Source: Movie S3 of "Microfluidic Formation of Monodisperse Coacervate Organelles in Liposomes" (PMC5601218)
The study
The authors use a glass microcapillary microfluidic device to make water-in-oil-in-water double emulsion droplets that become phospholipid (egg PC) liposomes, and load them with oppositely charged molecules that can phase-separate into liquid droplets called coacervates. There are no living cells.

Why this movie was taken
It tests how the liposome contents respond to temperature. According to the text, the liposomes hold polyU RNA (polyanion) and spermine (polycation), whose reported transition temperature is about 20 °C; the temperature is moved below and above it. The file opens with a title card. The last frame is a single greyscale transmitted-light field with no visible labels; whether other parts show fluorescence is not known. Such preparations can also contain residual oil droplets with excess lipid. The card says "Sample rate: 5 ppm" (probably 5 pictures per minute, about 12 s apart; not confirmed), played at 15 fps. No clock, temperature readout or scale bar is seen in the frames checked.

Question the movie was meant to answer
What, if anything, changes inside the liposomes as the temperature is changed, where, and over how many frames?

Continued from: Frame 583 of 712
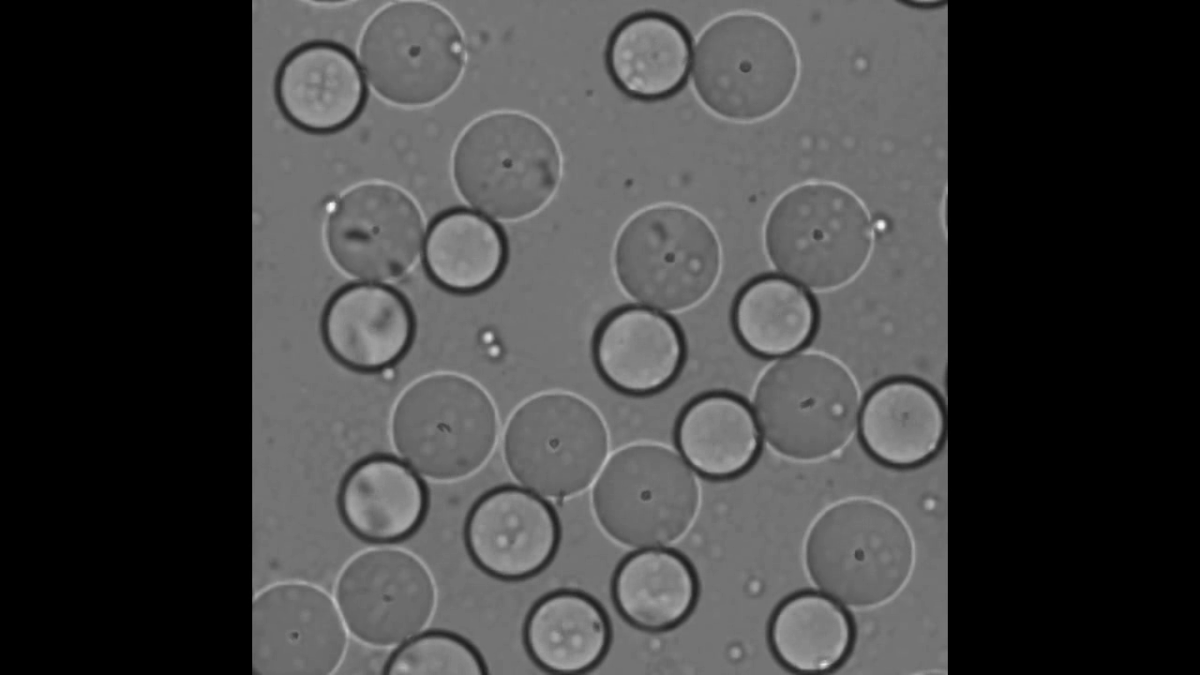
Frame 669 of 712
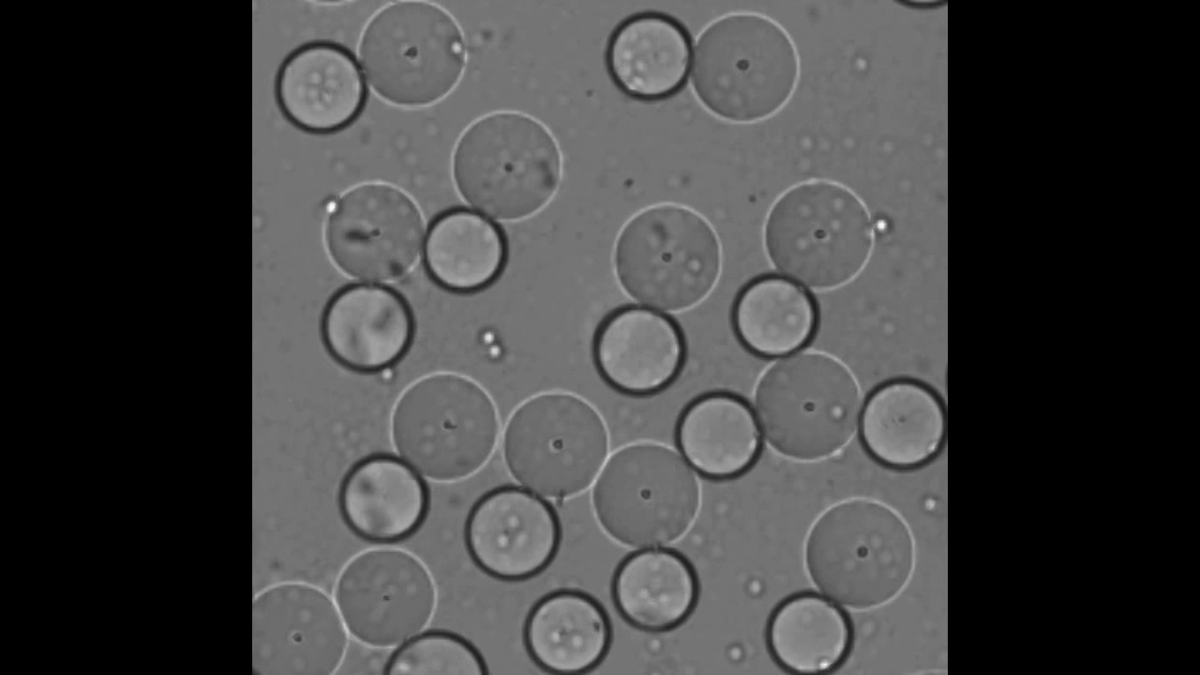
The polyU–spermine phase stays demixed, and one of its unfinished clusters now completes its rounding. In the liposome wedged between three oil droplets, the tilted rod is still irregular at frame 599, becomes compact abruptly by about 601, and then stays nearly round through 669. A rod seen end-on could look round briefly, but not so consistently, so delayed fusion driven by surface tension is likelier. My last two notes were therefore too quick to favour stuck droplets that only tumble: this material still flows and merges, just late and, once it starts, quickly.

The left-hand member of the touching trio keeps an irregular body, going from a hook through several blocky outlines to a blob with a short extension. Its droplets may be more viscous, coated with lipid, or mixed with residue.

Other coacervates keep their size and wander only slightly near the centres of almost stationary liposomes, as free droplets resting at the low point would. With no dissolution or new droplets, the sample probably remains above its transition, inside intact membranes.

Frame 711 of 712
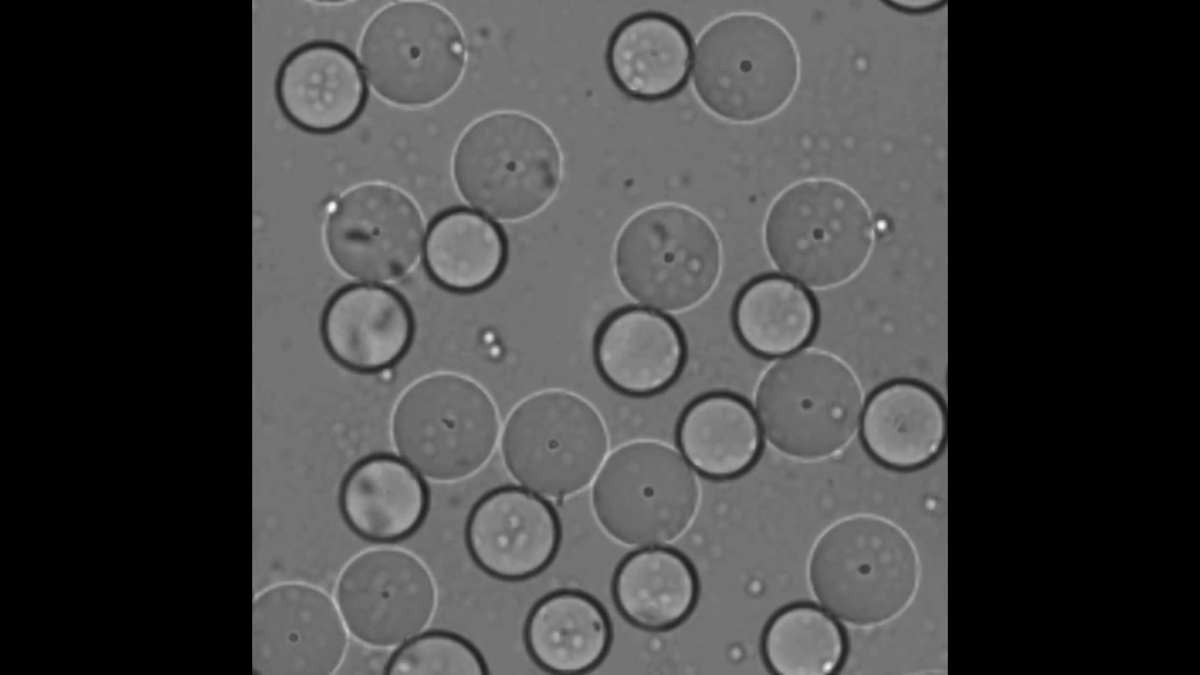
The polyU–spermine phase ends the recording demixed and stable, with one main coacervate of steady size in almost every liposome and no dissolution or new droplets over these 42 frames, about 4 to 8 minutes depending on whether each 12-second picture is held for two frames or one. The once-elongated body between three oil droplets stays round, supporting delayed fusion, while the left-hand member of the touching trio keeps an angular one, so merging there is probably still hindered.

The lower-right liposome drifts until about frame 681, then rests. Its coacervate travels with it and stays central while the pale spots stay behind, again placing the coacervate in the lumen and the spots on the chamber. Fine specks in the right-hand oil droplet regroup from dots to line to triangle, so they are probably loose particles in or beneath the oil, not a temperature response.

Over the movie, coacervates dissolved by about frames 299–323 and re-formed from about 405, inside membranes of steady diameter. This supports reversibility for one cycle, but without a temperature readout the exact transition cannot be placed.

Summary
Each liposome is a closed water-filled vessel in which polyU RNA and spermine either mix or separate into an RNA-rich liquid. Pairing releases ions and water, and the resulting entropy gain probably favours demixing when warm.

The sample appears by frame 75, already demixed and soon captioned above the LCST. Small coacervates gather, and most become one body per liposome by about frame 183, probably by settling to the low point and fusing. A cooling caption is up by frame 212, but the bodies keep their size, about a tenth of the liposome's diameter, until about 297. They then shrink to 55–75% of that diameter by 301 and are almost gone by 323. That is roughly 5 minutes if every frame is a 12-second picture, or half as long if each picture is held for two frames, as in the authors' companion movie of dewetting.

Lumens stay almost clear to about 400, across a jump in the sample position. Under a warming caption, specks grow from about 405, cluster by 433, and mostly form single bodies by 519 that last to 711. Membrane outlines stay closed, with diameters steady within a few percent, so the RNA probably stays inside throughout.

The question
Coacervates inside the liposome lumens dissolve on cooling and re-form on warming, while oil droplets and outside water show no matching change. Dissolution takes about 25 frames (299–323). Re-formation starts near 405, is widespread by 433, and coarsens to about one body per liposome by 519.

The movie answers clearly what changes and where, for one cycle. Frames 85, 293, 301, 323–325, 433 and 711 show it best. Outlines are equally faint at 293 and 323, yet only the first has bodies, and the outlines return at 325 without them; both argue against a focus effect. A dark streak that seems to survive in the lower-centre liposome is dirt fixed in the image. The movie answers timing only partly: there is no temperature readout, the picture interval is unconfirmed, and frames may be missing around 389–391. The roughly 20 °C transition cannot be checked. The re-formed bodies look about 80–95% as wide as before, but focus differs, so full recovery of the droplet volume is not shown.

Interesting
1. Coacervates fuse at very different speeds. The body between three oil droplets stays irregular until it rounds abruptly at about frame 601, and one in the touching trio is still angular at 711. Viscosity, lipid coating or impurities could hinder merging; I am fairly sure of the delay, unsure of its cause. Labelled RNA and lipid, with photobleaching recovery, would test this.

2. The two lower-left liposomes carry smaller coacervates, lose them early and regain them late and small. They may have encapsulated less RNA or spermine, which would shift both transition and visibility. I am moderately confident, though a small droplet also simply has less to dissolve, and local temperature could differ. Measuring labelled RNA per liposome against its transition temperature would separate these.

3. The liposomes' flattened oil contacts narrow between frames 85 and 301, suggesting slow dewetting, and touching liposomes stay separate. The authors' companion movie shows an oil shell retracting into an attached droplet that slides to the liposome's side, which supports this and also shows that tilting contributes. I am fairly confident of the narrowing, less of its cause. Residual oil might also alter membrane permeability. Side-view confocal imaging and dye-leakage tests on oil-attached and oil-free liposomes would check both.

